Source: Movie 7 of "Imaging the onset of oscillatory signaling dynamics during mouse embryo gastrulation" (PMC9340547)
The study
The authors culture living mouse embryos on a light-sheet microscope from gastrulation to early somite stages. They film a reporter of the segmentation clock gene Lfng and test what Notch signalling and the clock gene Hes7 do in its activity.

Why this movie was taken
It is the control for companion movies of embryos treated with the Notch inhibitor DAPT or lacking Rbpj or Hes7. The embryo carries LuVeLu, a fluorescent Venus reporter driven by Lfng regulatory sequence (cyan, brighter when the signal is higher). Controls in this set were wild type for Rbpj or Hes7; which one this embryo is, is not stated. The same embryo is shown from posterior (top) and distal (bottom), probably as maximum projections. The printed clock (h:min) runs from -00:48 to 25:24, about 12 min per distinct frame (estimated from the clock); the authors set 00:00 at early allantois bud stage. Time points were computationally aligned. Scale bar 200 µm.

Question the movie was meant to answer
How does the LuVeLu signal change in space and time in an embryo with undisturbed Notch signalling?

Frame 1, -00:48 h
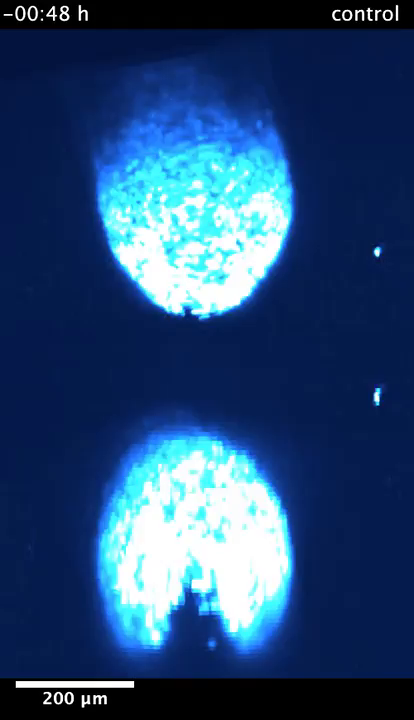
The embryo is a cup of epiblast in late gastrulation. Cells leave the epiblast through the primitive streak at the posterior midline and spread as mesoderm wings around both sides; the paraxial part of these wings will later form somites. Lfng encodes a glycosyltransferase that modifies Notch receptors, and in presomitic mesoderm it is transcribed in pulses, about every two to three hours in mouse, under Notch activation and Hes7 repression. From other work, LuVeLu's Venus is destabilised and its transcript short-lived, so the signal can fall between pulses. This control shows when and where pulses arise with Notch signalling intact; the DAPT, Rbpj and Hes7 movies then test what they require.

Just before allantois bud stage, cells across the streak region and both flanks already express the reporter strongly, before any somite is visible. Expression fades proximally, toward the extraembryonic border. Seen distally, two bright wings flank a dark midline wedge that opens probably anteriorly, so the midline there, perhaps node and emerging axial mesoderm, expresses little reporter. Neighbouring cells differ in brightness, most clearly in the posterior view, which could reflect unequal transcription or cell depth. Much of the distal signal is saturated, hiding differences among the brightest cells. One frame cannot show whether this is a pulse's peak or steady expression.

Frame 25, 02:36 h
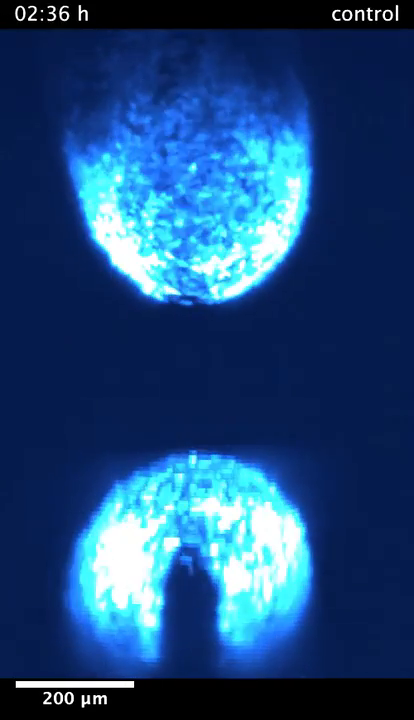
Lfng reporter expression first climbs a little, peaking around 00:00 to 00:24, then falls, so the opening frame caught cells shortly before a maximum. The fall is ordered: streak and posterior midline cells dim first, from about 01:00, while the mesoderm wings stay bright longest and only begin to dim by 02:00. Dimming within about two hours means Venus is being lost faster than it is made. Hes7 repression is the obvious candidate, because it ends later clock bursts, but it need not act here: in the companion embryo lacking Hes7 the early signal also peaks and then falls by roughly half within about four hours. The lag between streak and wings could be older paraxial mesoderm shutting Lfng down later, or an early clock phase delay; one decline does not prove oscillation, and bright cells leaving the streak for the wings could contribute.

Meanwhile the embryo widens, and the non-expressing midline lengthens into a nearly parallel-sided strip, losing its few expressing cells. This probably reflects the node and axial mesoderm extending between the wings, although reporter loss in bordering cells could also enlarge it.

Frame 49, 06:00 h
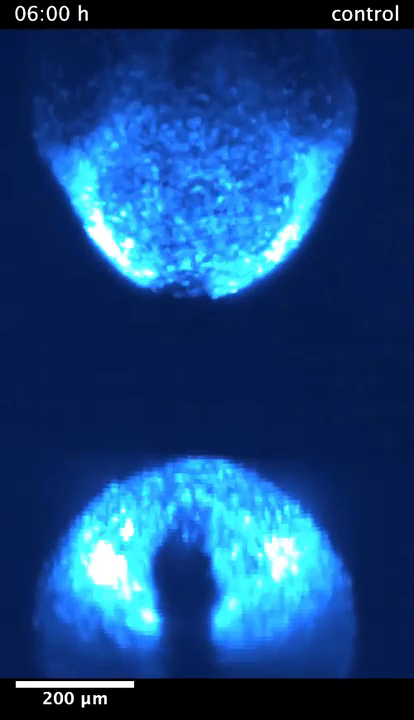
The mesoderm wings now go through the decline that the streak began earlier, and Lfng reporter expression shrinks to small paired domains. Broad bright areas persist to about 04:12, thin out, then fall most clearly between 04:48 and 05:24. By 06:00 the strongest expression is one patch in each wing, with weaker spots beside the anterior midline. This narrowing resembles the slowing, narrowing clock waves of later presomitic mesoderm, but the patches may simply be cells that switch off last.

The streak has already begun something new. Its decline pauses until about 03:24, deepens to a low near 04:24 to 04:36, and then streak cells and the mesoderm close to them brighten slightly on both sides, peaking around 05:24 to 05:48 while the wings are still dimming. The non-expressing axial region and the extraembryonic tissue do not brighten with them, so this is probably a faint first clock rise riding on the waning early pulse; one faint rise is not yet a rhythm.

Meanwhile the embryo widens by about a quarter, and the non-expressing midline becomes keyhole-shaped, its rounded posterior end probably the node and its narrower part axial mesoderm.

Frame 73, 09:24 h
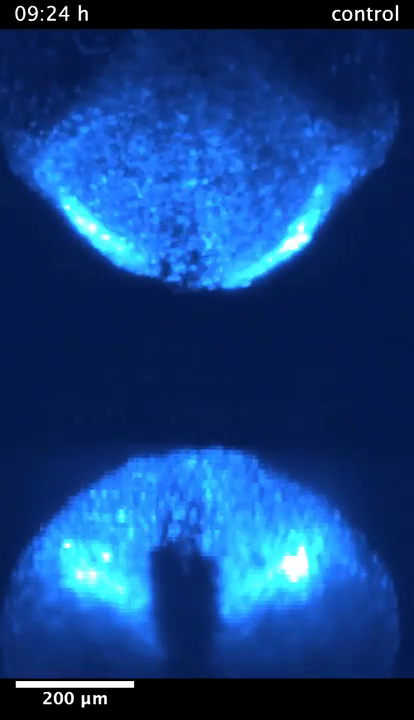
The Lfng reporter now shows a second, clearer clock rise. The streak and both flanks dim to a low near 06:36 to 07:00, then brighten together and peak around 07:48 to 08:12, about 2.2 h after the faint rise before it. One flank brightens more than the other, but the timing is shared. By 08:24 to 09:00 the rise lies further forward, beside the node, and by 09:24 the cells behind it have dimmed while a band remains from the midline to the lateral patch. On the stronger flank that patch shrinks until about 08:12, then strengthens as the band forms; on the other it weakens. The posterior-to-anterior order fits a clock wave passing into older mesoderm, with the streak leading the anterior band by about an hour. The short interval suggests that the clock starts near its usual two-to-three-hour pace but at low amplitude, while the early pulse is still fading.

Anterior to the bands, cells lose expression and leave a sharper front border, perhaps where maturing mesoderm switches Lfng off. Meanwhile the embryo widens by about a fifth and its flanks flare outward as the cup opens.

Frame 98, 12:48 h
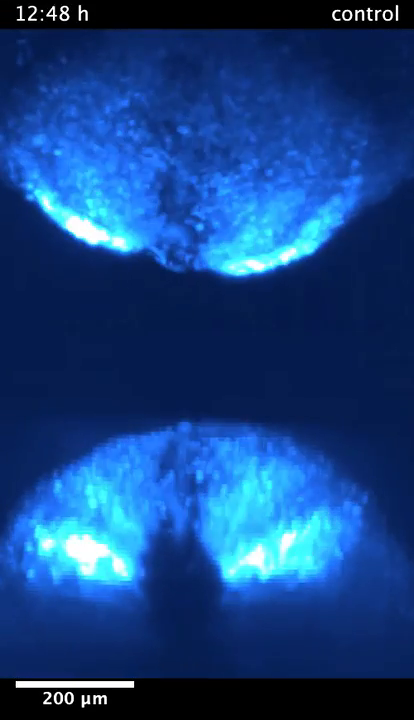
The presomitic mesoderm repeats its Lfng pulse, making a clock the better reading. From about 09:24, streak cells and the mesoderm beside them brighten on both flanks, peaking near 10:00 to 10:24. By 11:00 the rise has reached the level of the node, and by 11:36 the cells behind have dimmed while the anterior bands intensify. The posterior mesoderm then brightens again, in the streak by about 12:00 and beside it by 12:36, more clearly on one flank, while the bands stay bright. Successive posterior peaks are thus about 2.2 h apart, matching the interval before them, so the rhythm is already regular.

The posterior-to-anterior order fits Notch-driven bursts, each ended by Hes7 repression, with phase delayed in older cells; cells need not travel with the wave. The streak now leads the anterior bands by nearly two hours, so a new posterior rise begins before the old one has left the front. Both flanks pulse nearly together. The bands keep a sharp front border, probably where maturing cells stop cycling. Midline cells behind the node lose expression, leaving a dim cleft between the flanks.

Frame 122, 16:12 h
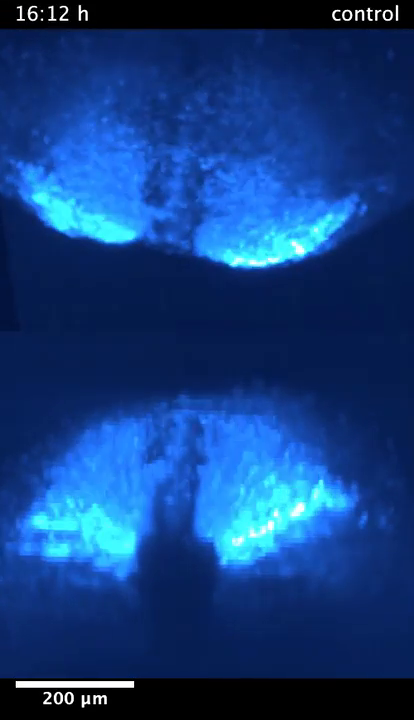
The presomitic mesoderm carries two more clock waves, now narrowing anteriorly into stripes. The posterior rise seen at 12:48 spreads beside the midline by 13:24, then fades there by 14:00 as the anterior bands break into rows of bright cells; on one flank they form an oblique stripe reaching laterally. By 15:00 a second, weaker stripe rises behind it across a dimmer gap, so older cells hold one pulse while younger cells begin the next. The gap closes by 15:36, and the posterior mesoderm is dim again by 16:12. This roughly two-hour repeat supports a regular clock. Narrowing fits oscillations slowing before cells stop cycling, although no somite boundary is visible. One flank's band weakens more, so amplitude or phase may differ between sides.

Proximal cells lose expression, restricting the reporter more closely to paraxial mesoderm. The midline cleft I described now resolves into two non-expressing strips flanking weakly expressing midline cells, probably remaining streak. Ahead of them, the non-expressing axial region extends posteriorly, perhaps as the node regresses.

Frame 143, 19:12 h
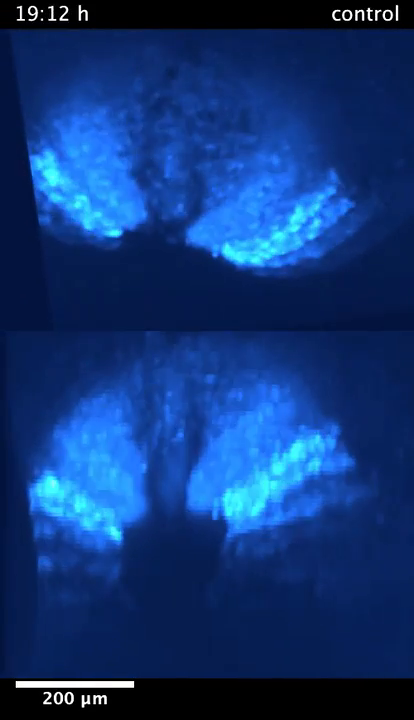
The presomitic mesoderm completes another clock cycle, with its Lfng wave ending as a narrow stripe behind the remnant of the last one. The streak and most posterior mesoderm brighten slightly first, around 16:00 to 16:24. On the better-seen flank the rise moves forward from there, reaching the middle of that flank by about 17:00 to 17:36 as the old front stripe dims, and by 17:48 a broad domain fills it. Its posterior cells then dim, and by 18:36 to 19:12 the rest has sharpened into an oblique stripe. The new stripe forms in more posterior cells while the old one lingers faintly ahead across a dimmer gap, so this is a new pulse, a little over two hours after the last. Before it has finished, the streak and posterior mesoderm of both flanks brighten weakly again around 18:00 to 18:24, probably the next cycle.

The opposite flank weakens, then re-forms its stripe by 18:36, suggesting the sides stay close in phase; its lateral edge is partly cut off. The fading stripes may mark cells leaving the clock to become somites, where other work finds residual Lfng, but no boundary is visible. Axial tissue still expresses little reporter.

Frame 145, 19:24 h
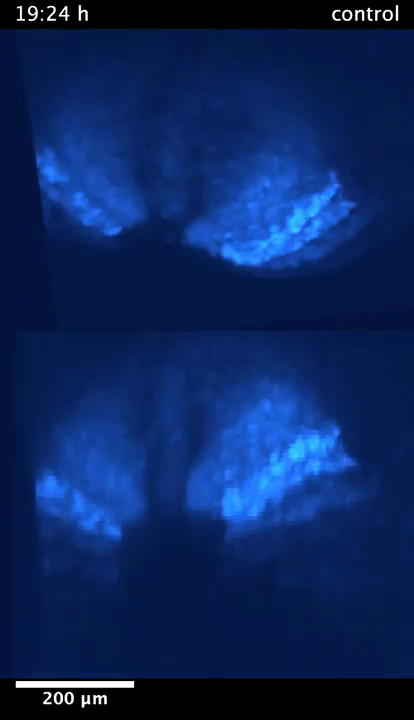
The presomitic mesoderm shows no clear clock step here: each flank keeps its oblique Lfng stripe in the same place, with the fainter older stripe still ahead of it on the better-seen flank. Reporter signal drops abruptly within one 12-minute step, but nearly everywhere at once, including the stripes, posterior mesoderm, weakly expressing midline cells and surrounding background. A Hes7-driven switch-off should instead pass from posterior to anterior, and earlier declines took about an hour or more as existing Venus was lost. The fall is therefore probably a change in illumination or image fusion, supported by the blurred midline cells and the shifted image edge.

The loss is greater on the partly cut-off flank, so left-right brightness cannot be compared across this step. It also weakens my earlier suggestions that the flanks differ in amplitude. Stripe position and order remain the safer readout of clock phase, and they have not visibly changed.

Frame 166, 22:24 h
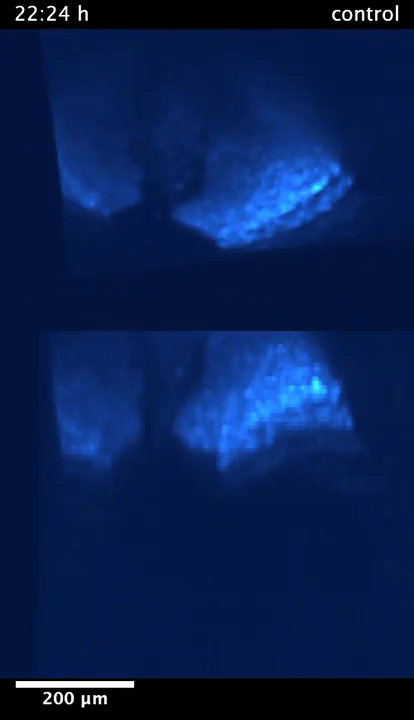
The presomitic mesoderm finishes one Lfng wave and starts another, so the clock keeps running through the earlier brightness drop. On the better-seen flank, the reporter expression already present behind the stripe at 19:24 moves forward from 20:00 to 20:24 and merges with the stripe's rear. By 20:48 the posterior cells have dimmed, leaving a compact oblique band. From about 21:24, and clearly by 22:00, expression rises again behind that band and fills the flank by 22:24. The roughly two-to-two-and-a-half-hour repeat and this order are as expected for successive Notch-driven bursts with Hes7 repression between them. In hindsight, the 19:24 frame probably caught an early step of this wave.

Anteriorly, the band's front row is set off by a thin dark line, and cells further ahead lose reporter. This could be a gap between successive pulses or a forming segment border; the reporter alone cannot tell.

The other flank keeps only a faint stripe and is increasingly cut off, so its phase is uncertain.

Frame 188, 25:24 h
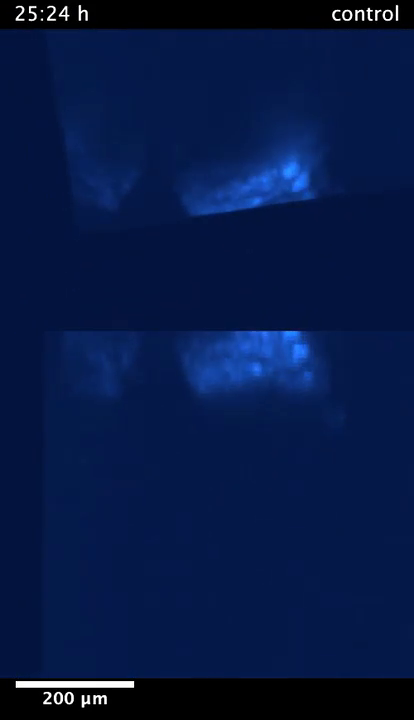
The presomitic mesoderm completes the wave that filled the better-seen flank at 22:24. Posterior cells dim by 22:48 to 23:24, while more anterior cells keep Lfng reporter in an oblique stripe that narrows through 23:48. The row ahead of the dark line fades, as expected if those older cells are leaving the clock, although no somite boundary is resolved. From 24:24 the stripe weakens, especially medially, and cells behind it become nearly as bright, so the flank looks more even by 24:48 to 25:24. This may be the start of another pulse, at about the expected two-to-two-and-a-half-hour interval, but it is not clear enough to count.

The embryo is also moving out of the imaged volume: a straight edge cuts its front, so lost area and dimming on both flanks cannot be read as the clock stopping. Overall, this control shows one broad early pulse, faint clock rises that begin while it wanes, and then stronger posterior-to-anterior waves at a steady pace, the pattern against which the Notch and Hes7 perturbations can be compared.

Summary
In presomitic mesoderm, Notch signalling drives bursts of Lfng transcription that Hes7 is known to end; because Venus is short-lived, LuVeLu can follow each burst. At -00:48 h, streak cells and mesoderm wings already express the reporter strongly, peaking near 00:00 to 00:24. Streak cells dim first, from about 01:00, and the wings follow, leaving paired patches by 06:00. While the wings still dim, a faint rise appears in the streak and beside it, peaking near 05:36. A clearer one follows at about 07:48 to 08:12 on both flanks, and rises then recur about every 2.2 h, beginning at the streak and reaching more anterior mesoderm later. Their anterior ends narrow into oblique stripes by 15:00 to 19:12, with older stripes fading ahead, as expected if cells slow and leave the clock. Axial midline tissue stays largely negative. Waves continue to about 23:48 on the better-seen flank. The drop at 19:24 is probably technical, and the embryo later leaves the imaged volume. No somite boundary is resolved.

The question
This movie answers the question clearly for the pattern and rhythm, and partly for amplitude. With Notch signalling undisturbed, LuVeLu begins as a broad domain (-00:48), declines from streak to wings (06:00), and meanwhile starts repeated posterior-to-anterior waves, faint at first (05:36), that end as paired stripes (16:12, 19:24). The period, about 2.2 h, comes from one embryo; saturation hides the true height of the first peak, the earliest rise is barely above the fading pulse, and brightness after 19:12 is unreliable. Late left-right comparison and the final cycle (25:24) are also unclear. What the waves require from Notch, Rbpj or Hes7 can be judged only from the companion movies; in the one Hes7-null embryo the early pulse still rises and falls, but no two-hour rhythm is evident.

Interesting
First, the early pulse is broader and longer than the later cycles, and the clock seems to start under it rather than after a silent gap. In the Hes7-null companion embryo the pulse still ends, so its decline may not use the Hes7 feedback that ends later bursts. I am fairly sure of the overlap but unsure of the cause; tracking single cells with LuVeLu and a Hes7 reporter through 00:00 to 10:00 would test this.

Second, the streak leads the anterior bands by about an hour near 08:00 to 09:00, but by about two hours, nearly a full cycle, from 10:00 onward. Older cells may be slowing as the phase gradient builds, or the field may simply have lengthened. Confidence is moderate in the lag and low in the cause; following phase in tracked cells of many embryos would tell.

Third, by 16:12 two non-expressing strips separate weakly expressing midline cells, probably streak, from cycling mesoderm. They could be cells that pause Lfng while changing fate, or simply tissue folds. The strips are clear, their identity is not; optical sections stained for T, Sox2, Tbx6 and Foxa2, with lineage tracing, would resolve it.

